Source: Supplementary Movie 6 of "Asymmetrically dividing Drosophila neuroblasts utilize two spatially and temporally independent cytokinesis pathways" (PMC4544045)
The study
The authors film neuroblasts, the asymmetrically dividing neural stem cells of the fly, in intact dissected third-instar larval brains, and ask what the mitotic spindle and cortical polarity each contribute to cytokinesis.

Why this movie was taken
It is the no-spindle condition. The neuroblast is a rod (rodH4.8) mutant, which lacks the spindle-assembly checkpoint and so can enter anaphase without a spindle; colcemid was added to depolymerize microtubules. Green is Sqh::GFP, the regulatory light chain of Myosin, used as a cortex marker. White is mCherry::Jupiter, a spindle (microtubule) marker. The caption mentions a merged movie and a single-channel movie side by side, but the frames supplied show only one panel, with both colours. Spinning-disc confocal, one frame every 10 s; printed clock (h:mm:ss) 0:00:00 to 0:14:00. Scale bar 5 µm. Apical and basal sides are not labelled.

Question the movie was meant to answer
In a neuroblast without a spindle, what happens to cortical Myosin and to cell shape over the time of division?

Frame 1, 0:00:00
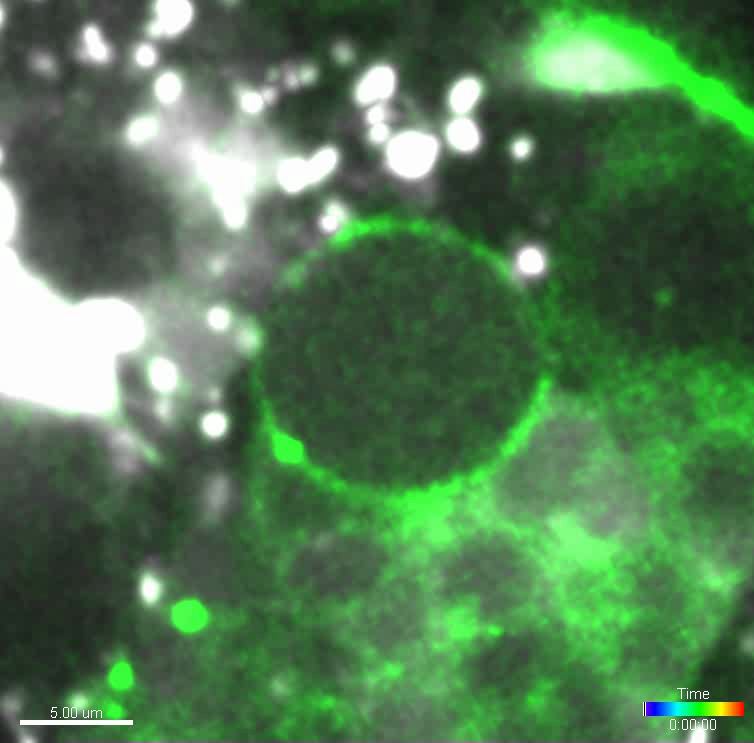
The large round cell is a neuroblast, about 12–13 µm across, sitting among other cells of the larval brain. The cluster of small cells pressed against one side is probably its progeny. Normally, a neuroblast enters mitosis, rounds up and spreads Myosin around its cortex. At anaphase, Myosin is lost from the poles, first apically and then basally, and concentrates in a basally shifted furrow that cuts off a small ganglion mother cell. Two sources could position that Myosin: the spindle, through the centralspindlin and Rho pathway, and the apical-basal polarity complexes. Here colcemid removes the spindle, while loss of Rod removes the checkpoint that would otherwise hold the cell in mitosis, so any Myosin patterning that follows must arise without microtubule guidance.

At this point the cell appears to be in mitosis before anaphase: it is nearly spherical, Myosin outlines most of its cortex, and there is no furrow. Jupiter shows no spindle or asters inside, as expected if the microtubules are depolymerized; the intense Jupiter bodies lie outside the cell. The Myosin rim is uneven, fainter along the flanks, but signal from neighbours adds to it on the progeny side, so I would not yet read this as polarity. One compact Myosin-rich spot on the rim is of unknown origin, possibly a remnant of an earlier division.

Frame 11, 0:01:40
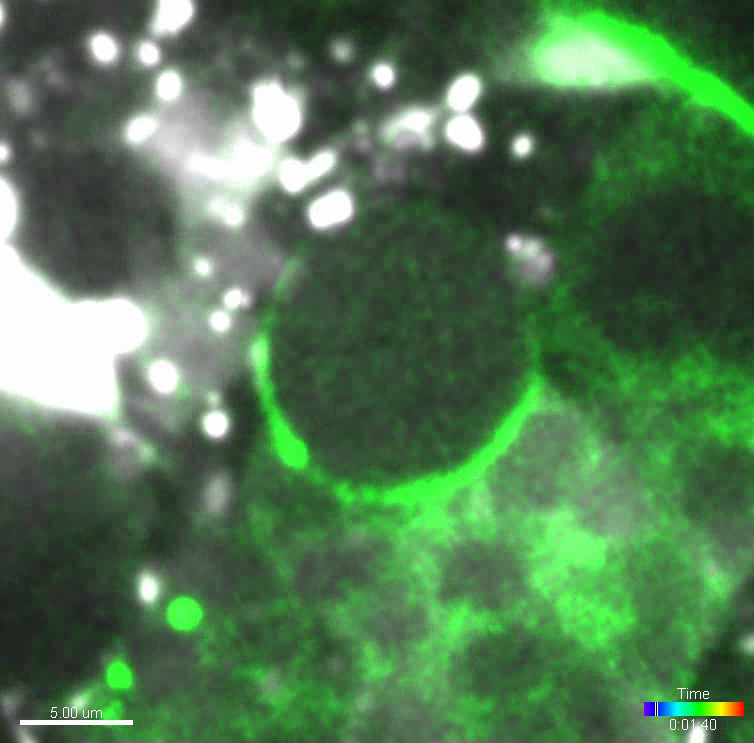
The neuroblast has broken the symmetry of its Myosin cortex without any visible spindle. Sqh::GFP thins on the cortex facing away from the progeny from about 0:00:30, is faint by 0:01:10 and almost gone at 0:01:40. Meanwhile Myosin strengthens on the progeny-facing half, and the flanks, faint at first, gain signal, most clearly on the side bearing the compact spot. Loss at one pole with gain elsewhere argues against bleaching and suggests that Myosin is redistributed. These frames cannot separate flow along the cortex from local release and re-recruitment.

The cleared side is probably apical, since progeny normally bud basally, and the timing suggests that the cell has entered anaphase. Jupiter still shows no spindle inside, so a polarity-based cue, probably the apical Pins complex, is a good candidate for the clearing. The cell has lengthened slightly toward the Myosin-poor pole, as a softened cortex there would allow, but no furrow has formed.

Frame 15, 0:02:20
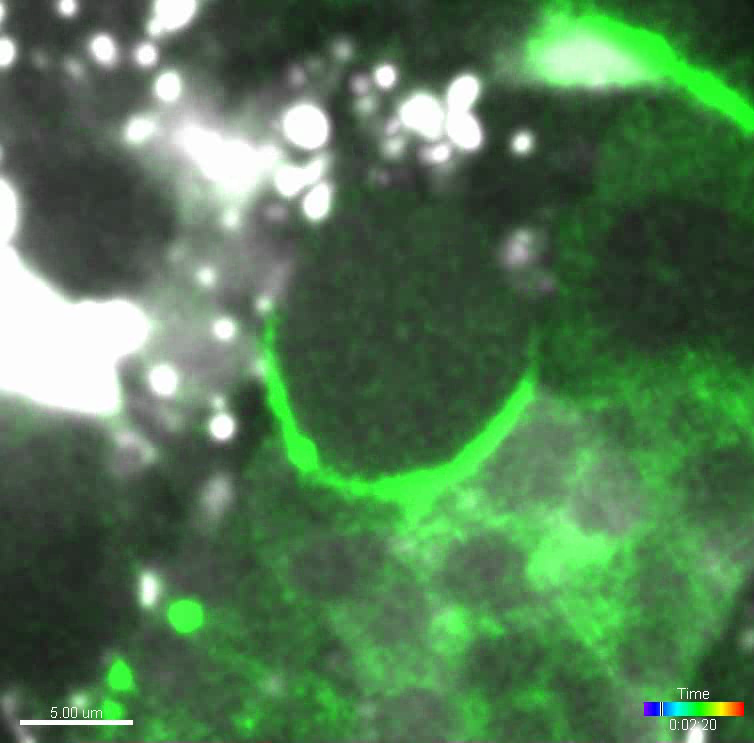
The neuroblast now confines its Myosin to a single basal cap, and the cap appears to be contracting. The last faint Sqh::GFP strip on the spot-bearing flank fades by about 0:02:00, and the cap's edges then shift slightly further toward the progeny. Within the cap Myosin brightens and fills the thin stretch beside the compact spot. The flanks beneath it straighten and draw inward, carrying the spot about half a micrometre with them, so the basal half tapers. The Myosin-poor half stays broadly rounded and expands: its pole now lies about 1.5 µm beyond its starting position, whereas the base has hardly moved. Contractile tension in the cap, pressing cytoplasm toward a softer apical cortex, probably explains this shape.

In normal neuroblasts the basal pole clears about a minute after the apical one (PMC5680339), leaving an equatorial band. Here, almost two minutes after apical thinning began, it stays Myosin-rich, and Jupiter still shows no spindle. Basal clearing may therefore need microtubules, though it could simply be late. The retreating edge and inward-moving spot fit cortical flow, but local Myosin release remains possible. There is still no furrow.

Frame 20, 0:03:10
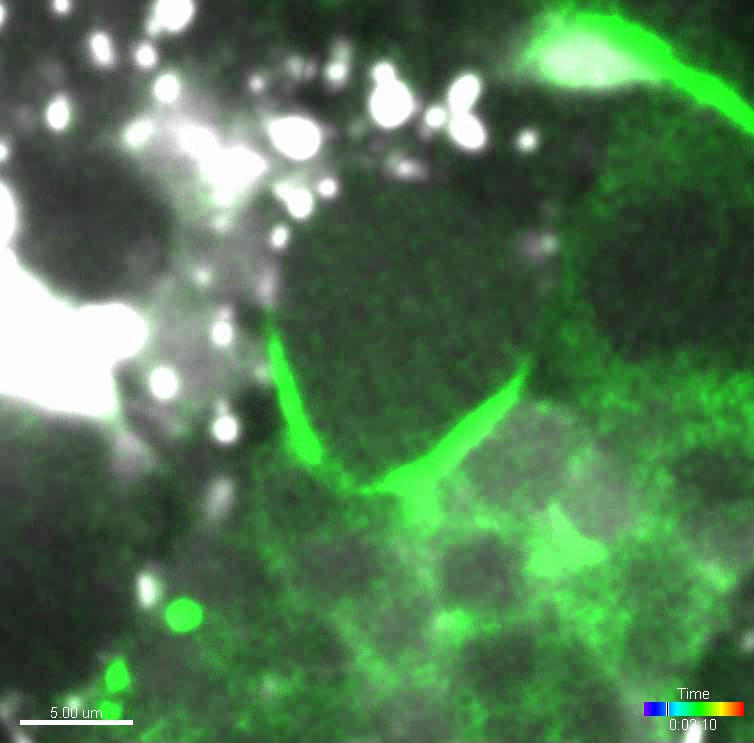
The neuroblast's basal cap keeps contracting, and its Myosin is now dividing into two thick arms. The flanks beneath them straighten until the basal half forms a blunt V, and the compact spot, drawn inward by roughly another half micrometre, stretches along its flank and merges into one arm. The Myosin-free apical cortex gives way at the same time: its pole advances about another micrometre in these 50 s, to roughly 2.5 µm beyond its starting position. The softened apical half is probably taking up cytoplasm squeezed from the narrowing base, though pressure is not measured here.

Between the arms, beside the spot, the cap thins from about 0:02:50 to a faint strand by 0:03:10. Local Myosin loss may be starting near the basal pole, about two and a half minutes after apical clearing began and still with no Jupiter-labelled spindle. In other rod mutants treated with colcemid, basal clearing also follows apical clearing by nearly three minutes, compared with about one in normal cells (PMC5680339). The spindle may thus set when this pole clears, rather than whether it does. Alternatively, the arms' tension may be stretching a weak stretch of cortex, or it may be tilting out of focus. There is no indentation or bud yet.

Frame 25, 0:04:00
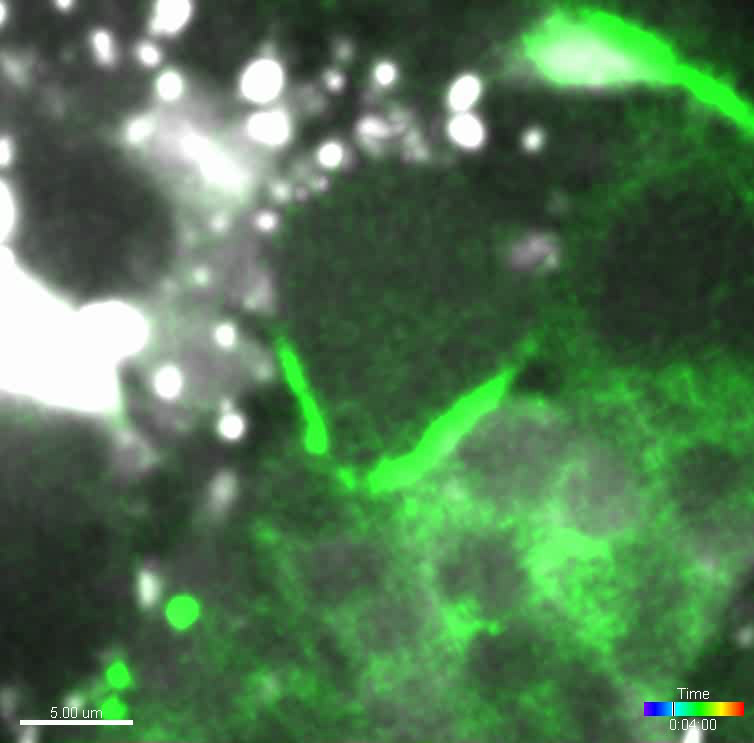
The neuroblast's Myosin cap is shortening from its outer edges, still without a spindle visible in the Jupiter channel. The arms' apical-side ends retreat, by about half a micrometre on the spot-bearing side and nearly 1 µm on the progeny side, mostly after 0:03:30. The flank between them narrows from roughly 11 to 10 µm, and a small dark space opens beside a neighbour where the flank pulls in. The apical pole creeps outward by about another half micrometre, to some 3 µm beyond its starting position, consistent with displaced cytoplasm.

The arm on the progeny side thickens as it shortens, suggesting contraction and compaction of Myosin rather than simple loss. The spot-bearing arm grows thinner as well as shorter, so release or drift out of focus may contribute there.

Basal clearing is not steady: the connecting strand recovers around 0:03:30–0:03:40, then thins and fragments by 0:04:00. That reversal suggests a fluctuating or stretched cortex on top of any delayed loss. The cell is tapering, but has neither furrow nor bud.

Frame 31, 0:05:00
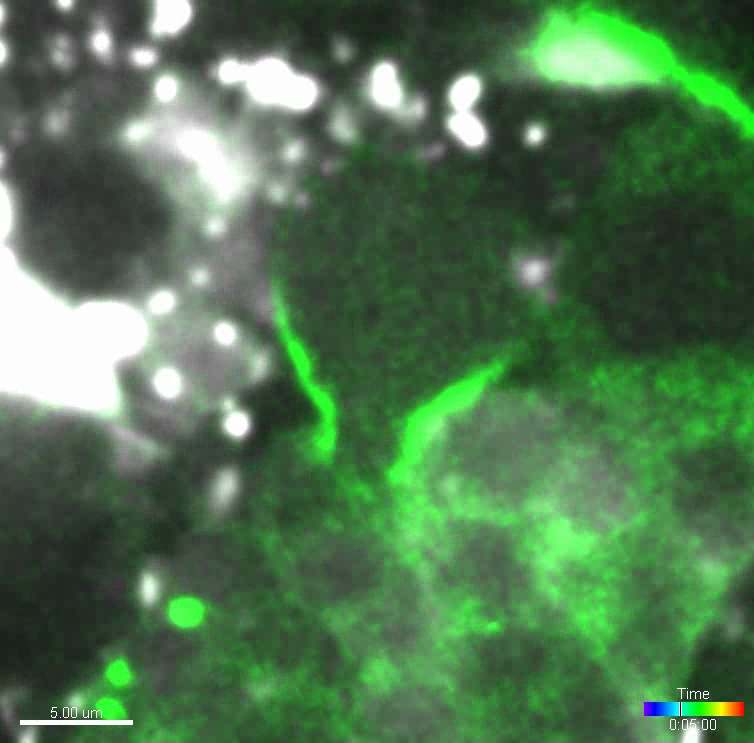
The neuroblast now starts a furrow near its basal end, still with no Jupiter-labelled spindle. From about 0:04:20–0:04:30 the progeny-side arm bends into the cell, and by 0:05:00 the spot-bearing arm has turned inward too, its basal tip flaring outward. Where they face each other, the cell narrows from about 5 to 3.5 µm, consistent with a contracting Myosin ring seen in section. Polarity cues could position it, though these frames do not test them directly.

The strand linking the arms fades to a remnant, leaving a Myosin-poor gap at the base. Beyond the neck that base moves outward by about 1 µm, and cytoplasm continuous with the cell body fills a small lobe there: probably the beginning of a bud. Outward movement of the cortex just as its Myosin falls favours local clearing and softening, as at the apical pole earlier, over a mere tilt out of focus.

Contrary to the earlier shortening, the spot-bearing arm grows thinner and extends 1–2 µm apically. Stretching by furrow tension, renewed recruitment or a shift in focus could explain this.

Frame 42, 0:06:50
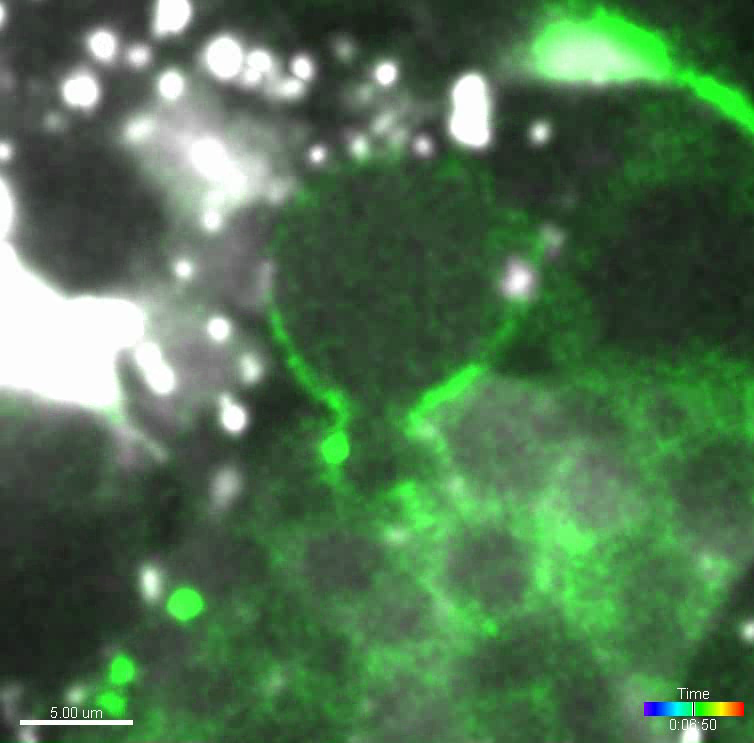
The neuroblast has stopped narrowing its basal neck and is letting Myosin return to its apical cortex, still without a Jupiter-labelled spindle. The neck settles at about 3 µm and barely tightens after 0:05:40. A very faint apical rim returns by about 0:05:20, while the neck is still closing; it is clear at 0:05:40 and patchy around much of the apical half by 0:06:00. Meanwhile the spot-bearing arm thins markedly and the progeny-side arm more modestly. In normal neuroblasts Myosin also flows out of the ring over the whole cortex midway through closure (PMC10238489), so this return need not mean failure; direct recruitment is also possible. The returning rim probably restores tension: the once-straight flanks now curve outward and the cell body rounds up.

Beyond the neck, the cell now carries a small bud, roughly 3 µm across and Myosin-poor inside, with a faint strand of cortex along its base. It lies where a ganglion mother cell would form, but its cytoplasm remains joined to the body through the open neck. A compact Myosin spot separates from the arm's tip from 0:05:20 and rounds up beside the neck. It is probably the earlier spot re-emerging, because it sits at the same distance along the cell; Myosin shed from the furrow is the alternative. Whether the stall is a pause or a failure is open.

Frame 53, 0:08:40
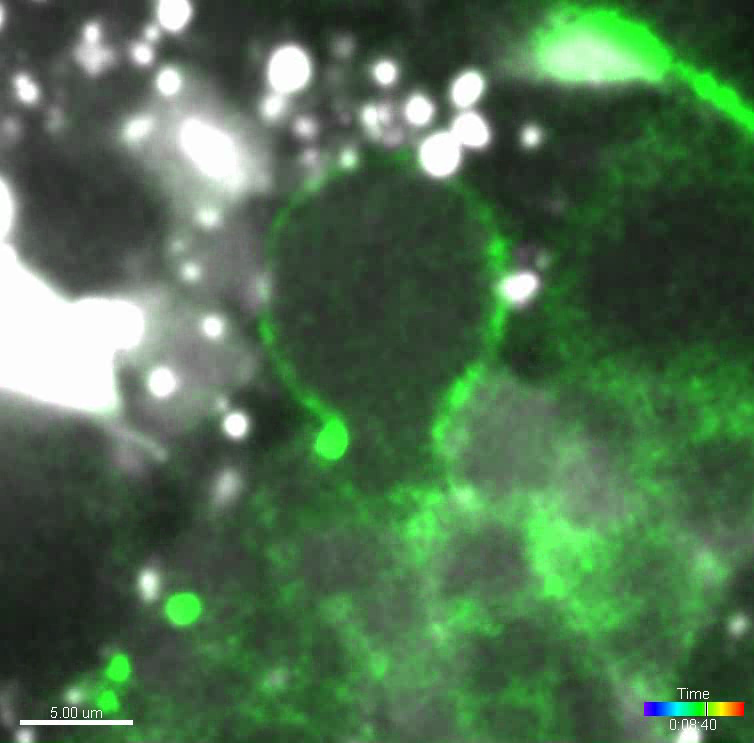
The neuroblast's furrow is now opening, so the stall looks more like a failing division than a pause. The neck holds at just over 3 µm until about 0:07:00, widens to nearly 4 µm by 0:07:30, then opens further to about 4.4 µm. The small bud beyond it stays outlined by a faint strand running from the compact Myosin spot around the base, and it becomes ever more broadly joined to the cell body. The progeny-side arm straightens toward the cell's long axis, thins and becomes patchy by 0:08:40. On the other side, the inward-bent tip disappears and the spot ends up at the arm's end.

Meanwhile Sqh::GFP forms a more continuous apical rim and strengthens along the progeny-side flank, whose shoulder pulls in, making the body rounder. Cortical tension is probably evening out as furrow Myosin weakens, although recruitment from the cytoplasm could also supply the rim.

Jupiter still shows no spindle. In other neuroblasts, RacGAP50C, a centralspindlin subunit, concentrates a Rho activator at the furrow; depleting it sends excess Myosin to the poles and widens the furrow, though those cells still finish (PMC10238489). The missing microtubules could cause a stronger version of the same defect here. Rotation of the neck relative to the focal plane remains possible.

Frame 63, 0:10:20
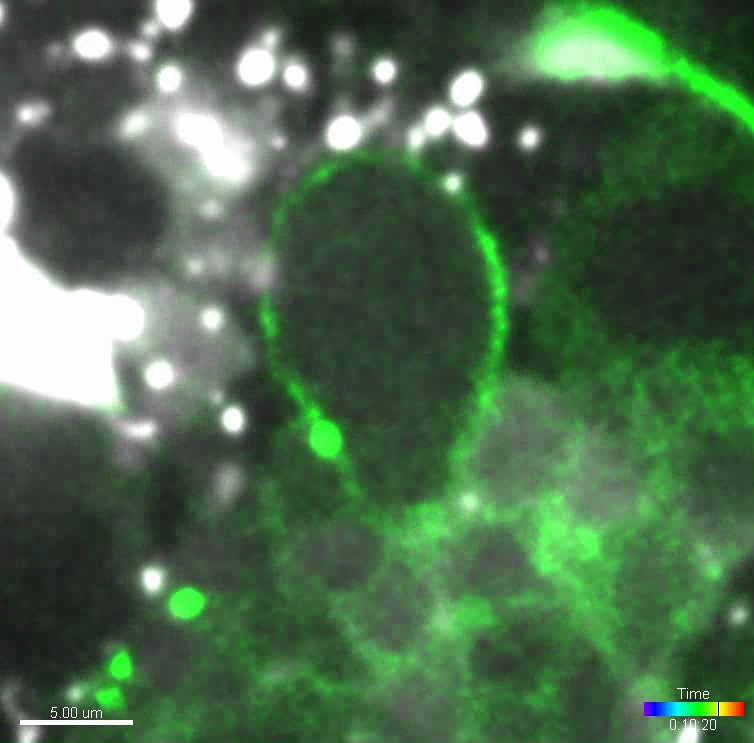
The neuroblast's furrow has regressed, leaving what looks like one undivided, pear-shaped cell. The passage at the former neck widens from about 4.4 to 5.5 µm, mostly by 0:09:30, and its inward bend smooths into a taper. The small bud loses its separate outline: its cortex now runs on from the spot-bearing flank, past the compact Myosin spot, to the narrow end of the pear, so the cell has drawn the bud back in as its own base. Both sides straightening into one outline makes rotation of the neck a weaker explanation.

On the progeny side, Myosin at the old furrow fades while the flank further apically strengthens, most clearly by 0:10:20. Flow away from the furrow or local release with new recruitment could do this. The spot stays at the old neck without holding it closed.

With no Jupiter-labelled spindle throughout, the cell could start a furrow but not sustain it, probably for lack of microtubule-dependent Rho signalling. The study's aurB RNAi movie gives a parallel: that neuroblast still has microtubules, yet its basal furrow also opens again into a pear. Aurora B acts upstream of centralspindlin (PMC5680339), so losing that signal may be enough.

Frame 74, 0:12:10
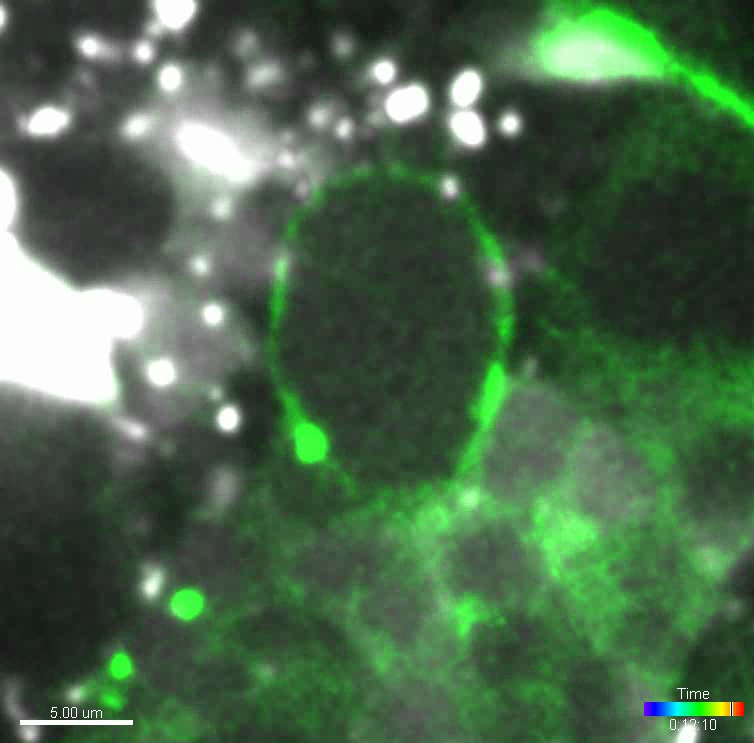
The neuroblast is relaxing from a pear toward a rounder, undivided cell as the last trace of its furrow disappears. The former neck opens from just over 5 to roughly 6.5 µm, and the compact Myosin spot rides outward with its flank by about 0.7 µm. The cell shortens by about 1 µm from end to end, its maximum width barely changes, and the narrow base becomes blunt. Tension from a Myosin rim that now surrounds most of the cell probably drives this rounding by pushing basal cytoplasm back into the body.

The cortex is not uniform, however. On the progeny-side flank, slightly apical to the old neck, Sqh::GFP gathers from about 0:11:00 into a dense patch that persists to 0:12:10. This could be local recruitment or compaction as the cortex shortens, but the flank does not indent there, so it is not a second furrow. Signal from the adjoining progeny may contribute.

Jupiter still shows no spindle, and I cannot make out a re-forming nucleus, so mitotic exit remains inferred.

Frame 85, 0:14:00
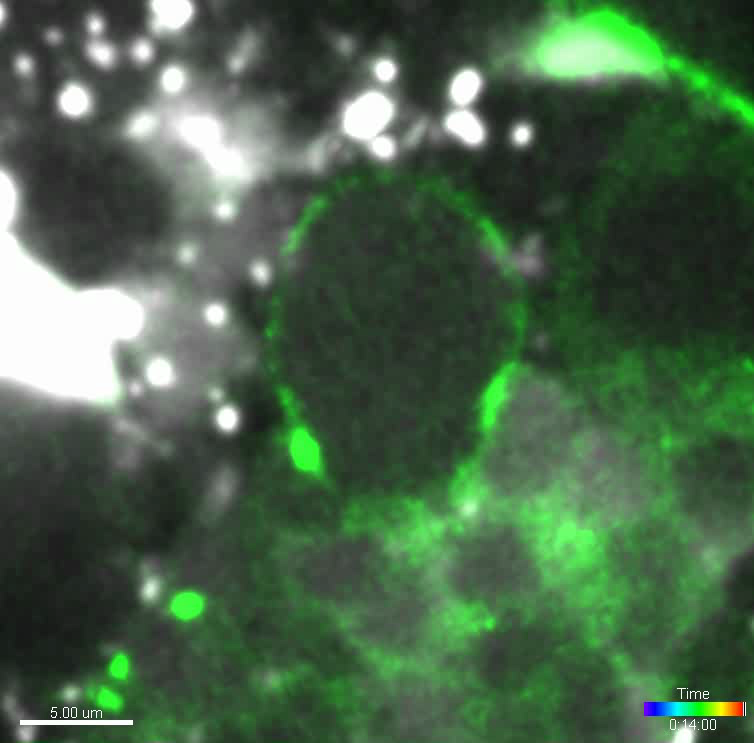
The neuroblast ends the movie as one undivided cell whose cortex is probably losing contractility. From about 0:12:50 its Myosin rim becomes thinner and patchier, most clearly on the spot-bearing flank, while its body widens by nearly 1 µm with little change in length. Bleaching is too weak to explain this, because the flanks lose roughly a third to a half of their signal while the neighbouring progeny dim by less than a tenth and the spot hardly changes; focus drift could contribute. In normal neuroblasts Myosin leaves the cortex as the nuclear envelope re-forms (PMC10238489), so mitotic exit is a likely cause, but I still see no re-forming nucleus. The apical rim blurs outward around 0:13:00–0:13:20, then becomes smooth again, perhaps a brief bulge of weakened cortex or a change in focus.

Myosin remains concentrated in the compact spot and the progeny-side patch, beside the old neck. The spot elongates along its flank and the patch shortens, yet the passage widens slightly rather than narrowing, so they do not restart a furrow. The base remains tapered, so rounding is incomplete.

Overall, without a Jupiter-labelled spindle, this cell cleared apical Myosin, began a basal furrow and a small bud, probably guided by polarity, but did not complete division.

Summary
The neuroblast polarizes and constricts its Myosin cortex without a visible spindle, but does not complete cytokinesis. At 0:00:00 it is round, and Myosin outlines most of its cortex. From about 0:00:30 Sqh::GFP leaves the cortex facing away from the progeny, probably the apical side, and by 0:02:20 it is confined to a basal cap. As that cap contracts and the base tapers, the Myosin-free apical pole advances about 3 µm by 0:04:00. The cap resolves into two arms by 0:03:10, its basal pole thins from about 0:03:00, and the arms bend inward from about 0:04:20, forming a neck about 3.5 µm wide at 0:05:00. A small Myosin-poor bud swells beyond it. Apical polarity proteins are the likely guide, though none is labelled.

Faint apical Myosin returns from about 0:05:20, and the neck stalls near 3 µm. It reopens after about 0:07:00, and the bud merges back to leave a pear-shaped cell at 0:10:20. By 0:14:00 the apparently undivided cell is rounder, with a thin, patchy rim. Missing microtubule-dependent Rho signalling probably explains the failure: it was not tested here, but the study's aurB RNAi neuroblast also regresses into a pear although it has microtubules.

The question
Without a visible spindle, cortical Myosin clears from the presumed apical side, concentrates basally, clears late from the basal pole and contracts into a basal furrow, which stalls and regresses. Cell shape follows: round (0:00:00), basally tapered and apically extended (0:03:10), necked (0:05:00), budded (0:06:50), pear-shaped (0:10:20) and partly rounded (0:14:00).

The movie answers clearly for Myosin and the overall shape of this cell in this plane, and only partly for the outcome. The bud is seen to rejoin the body, but one plane without a membrane or DNA marker cannot fully establish that division failed or when mitosis ended. It does not identify the cue, and one cell cannot show how often furrows regress.

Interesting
The compact Myosin spot merges into an arm by 0:03:10, and a spot at the same distance along the cell stands beside the neck from 0:05:20 onward, so it is probably one persistent structure. The wild-type control carries a similar basal spot, which stays on the ganglion mother cell side of the furrow. A remnant of an earlier division is my best guess; label septins or Anillin, track it in three dimensions and ablate it to see whether it biases contractility.

The furrow stalls as apical Myosin returns, from about 0:05:20. Normal neuroblasts also release Myosin from the ring midway through closure, and depleting the centralspindlin subunit RacGAP50C makes the release excessive and widens the furrow (PMC10238489). The open question is whether the release here is excessive, or the ring simply lacks Rho activity to hold it. Photoconvert furrow Myosin, image a Rho sensor, and activate Rho locally at the neck.

Basal Myosin thins about two and a half minutes after apical clearing begins, close to the nearly three-minute delay reported for this condition, against about one minute normally (PMC5680339). The base then moves outward, which supports true clearing, although the linking strand's recovery around 0:03:30 shows that it is not steady. Chromatin is an unlikely cause, since that work found it neither necessary nor sufficient. What clears the basal pole without a spindle remains open; a Rho sensor with a membrane marker, imaged in three dimensions, would help.

